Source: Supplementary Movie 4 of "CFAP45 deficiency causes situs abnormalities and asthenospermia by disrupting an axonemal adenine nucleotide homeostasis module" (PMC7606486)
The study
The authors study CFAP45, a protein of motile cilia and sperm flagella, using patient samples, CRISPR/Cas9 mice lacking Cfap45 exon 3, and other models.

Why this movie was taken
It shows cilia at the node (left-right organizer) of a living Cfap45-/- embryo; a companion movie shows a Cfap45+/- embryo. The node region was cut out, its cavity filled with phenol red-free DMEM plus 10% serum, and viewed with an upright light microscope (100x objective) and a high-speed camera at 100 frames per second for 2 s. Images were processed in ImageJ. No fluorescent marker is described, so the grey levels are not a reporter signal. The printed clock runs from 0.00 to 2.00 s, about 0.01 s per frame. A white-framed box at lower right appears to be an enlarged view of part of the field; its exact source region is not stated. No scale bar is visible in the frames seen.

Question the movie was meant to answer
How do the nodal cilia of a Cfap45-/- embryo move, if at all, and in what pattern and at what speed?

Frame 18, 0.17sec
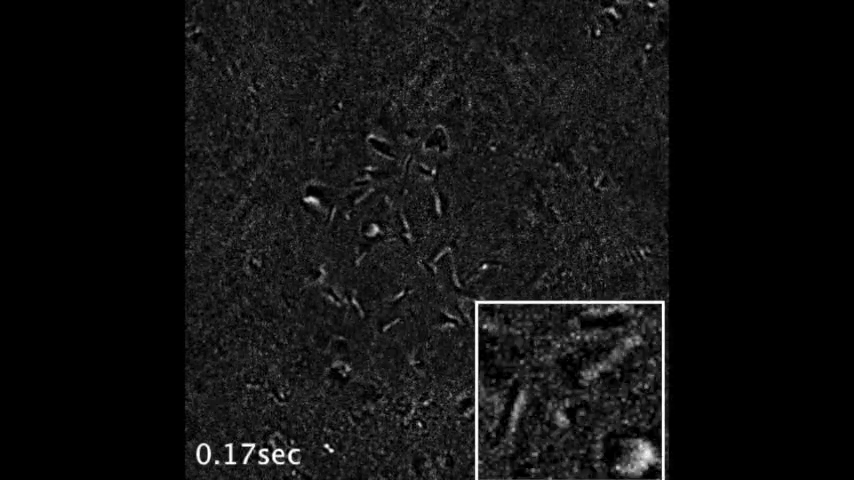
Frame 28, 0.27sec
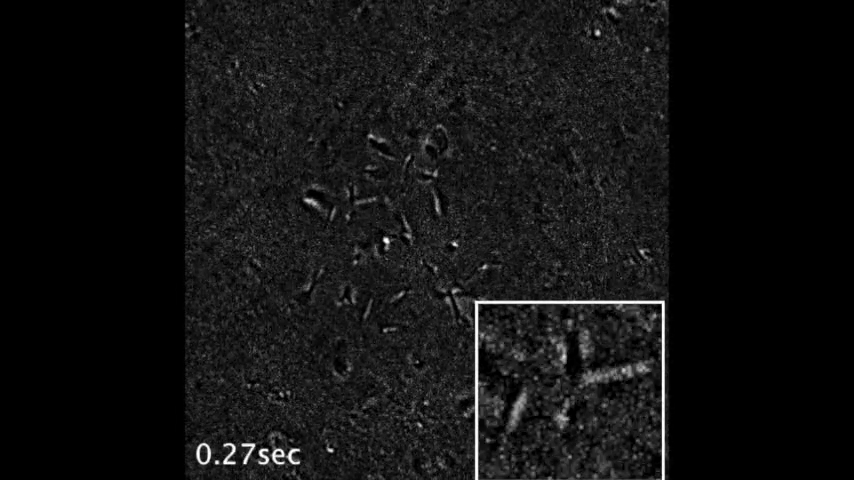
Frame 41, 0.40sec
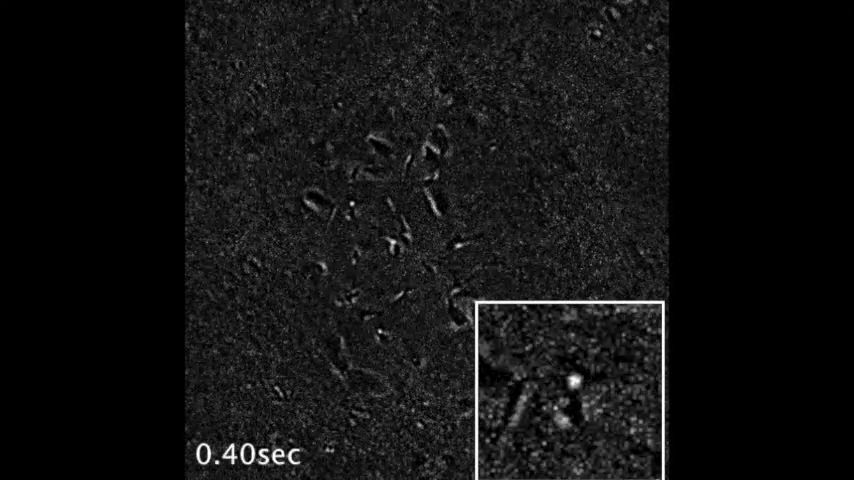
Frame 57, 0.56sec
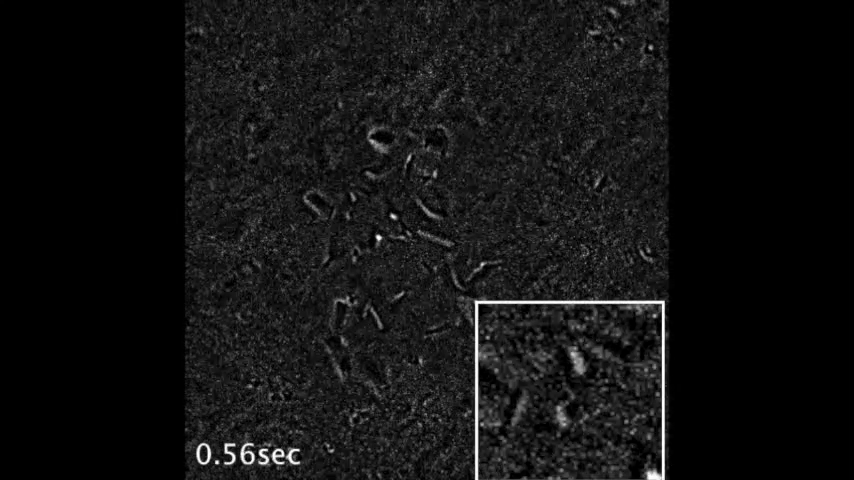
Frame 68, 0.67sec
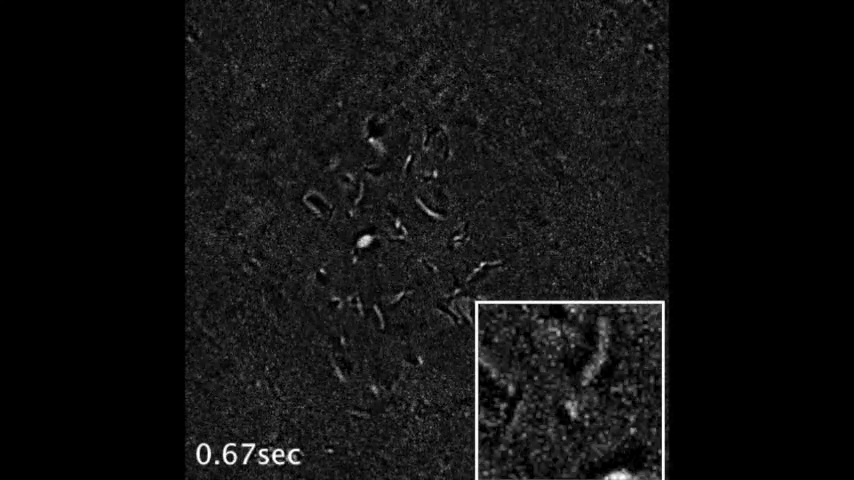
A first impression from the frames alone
A mutant cilium turns counterclockwise once, then reverses to clockwise. Seen: the rod swings counterclockwise as displayed from about 0.03 s and passes over its base to complete a turn by about 0.52 s. From about 0.57 s it swings clockwise and later keeps turning that way, while the tracked cilium stays clockwise in every turn. Established: mouse nodal cilia normally rotate with one handedness, which depends on the order in which dyneins fire around the doublets. Inference: without a protein inside the doublets this order may be bistable, so a slow cilium can switch direction. Upright passage and two closely placed cilia could confuse the trace. Controls may also reverse occasionally.

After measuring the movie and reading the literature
One slow mutant cilium briefly swings backward
In a mouse embryo lacking Cfap45, one slow left-right-organizer cilium made one counterclockwise sweep of about 130 degrees and one out-and-back swing before settling into clockwise turns, but a control cilium also made counterclockwise sweeps of similar size, so neither a full counterclockwise turn nor a mutant-specific reversal is shown.

Two tests came out against the bold claim. First, the supposed complete counterclockwise turn (f1-46) has no consistent net area: median +10 px^2, positive in 14 of 27 settings. Second, a control cilium also sweeps counterclockwise by about 105-110 degrees. Recording slowed controls, or either genotype for longer, cannot be done from these files.

Nodal cilia are single 9+0 cilia that normally turn clockwise. The part that is seen is real. In one Cfap45-/- cilium, based near (454,246), the rod swings from up, through left, to lower left between frames 2 and 17: about 130 degrees counterclockwise, above empty-field noise. Its other 4 of 5 left-side sweeps are clockwise. The first left-side loop (f1-28) is positive in 24 of 27 settings, and the later cycles are negative in nearly all.

The rod never sweeps through the bottom. After lower left it shortens, stands end-on, points right at f30-42, stands end-on again and reappears at upper left. This is one reversed sweep plus an out-and-back stroke, followed by steady clockwise rotation. The enlarged box shows another cilium.

In the control movie, one cilium at (501,254) swings back and forth with counterclockwise sweeps (f27-35, f49-61) and near-zero loop area, then makes larger clockwise loops. A second mutant cilium near (324,262) also starts irregularly and later turns clockwise. The focal cilium still differs in having a mostly positive first loop, but that is one event in one cilium of one embryo. Other mutant sites also have positive windows that I could not resolve into rods, so no frequency of reversal can be given.

A neighbouring cilium reaches toward the focal base about every 43 frames, during both the reversed and the clockwise sweeps, so contact alone does not explain the difference.

The best reading is irregular, partly back-and-forth beating that settles into clockwise rotation (about 70%). Brief true counterclockwise rotation remains possible (about 15%). A role for Cfap45 loss, and the bistable dynein order, are untested.

Fig. 4h and 4i report slower rotation and weaker flow; the text and supplement passages searched say nothing of direction. The nearest paper opened reports irregular, often planar nodal trajectories in calaxin mutants. Anticlockwise rotation is known in oviduct cilia lacking Rsph4a. What is left as new is small: one cilium passing from such motion to clockwise turning on film.

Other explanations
1. True brief counterclockwise rotation, then a switch. About 15%. For: f1-28 area +133, positive 24/27; same base. Against: net area f1-46 about zero; no sweep through the bottom; one event at the film's start; control CCW sweeps.
2. Push or flow from the neighbour (base about 458,290). About 10% as sole cause. For: its upward phase recurs about every 43 frames, close to the later focal rhythm. Against: the same phase accompanies both the CCW sweep and the CW sweeps.
3. Two bases, base/tip mix-up or image-subtraction ghosts. About 5%. For: ghost dots at f65-82 and f118-124. Against: continuous sweep from one base in every frame of f2-17 and at three trial bases.
Separate question, mutant effect or ordinary irregularity: cannot be separated. One mutant and one control node, 2 s each; the control CCW sweeps count against a mutant-only effect.

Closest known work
Nearest: PMC6586612 (opened), calaxin. Efcab1-/- mouse nodal cilia 'moved in an irregular, not rotary manner and often in planar trajectories'. Same: irregular, partly planar motion in mutant nodal cilia. Differs: other gene; no CCW-to-CW switch in one cilium in the passages read. Left as new: only that one Cfap45-/- cilium goes from such motion, including one CCW sweep, to clockwise rotation within 2 s.
PMC7147805 (opened), Rsph4a KO: trachea cilia rotate clockwise, ependymal cilia mix clockwise and planar motion, 27% of oviduct cells anticlockwise. Same: handedness and planar/rotary motion can vary. Differs: not node cilia, no switch in one cilium.
PMC7817014 (opened), Cfap53: node cilia immotile; no reversal in passages read.
PMC12541429 (opened): CFAP45 cited as a microtubule inner protein; no node result found.
PMC2814853 (opened): normal clockwise node rotation.
Shinohara 2015 (Dev Cell) on node cilia was not found in the open collection; it is known here only from citations in checks, and is the most relevant unread paper.

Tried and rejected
- Full CCW turn: failed the area test over f1-46.
- Mutant-specific CCW sweep: failed, since a control cilium has sweeps of similar angle.
- Different bases: rejected for f2-17. Duplicate frames: none.
- Enlarged box: a 3x copy of a region near x 321-382, y 178-212 (correlation 0.81), a different cilium.
- Rotation-sense maps find known clockwise rotors in both movies, e.g. mutant (357,203) and control (405,275), negative in all 8 windows. Red rings are off-centre artefacts. Mixed mutant sites could not be resolved.
- Single-setting tip areas were too dependent on settings; replaced by the 27-setting medians.
- Automatic sweep segmentation failed on most control frames; redone with angles in a check.
- Not possible here: reversals scored per cilium over 30 s, two focal planes, or slowed controls.

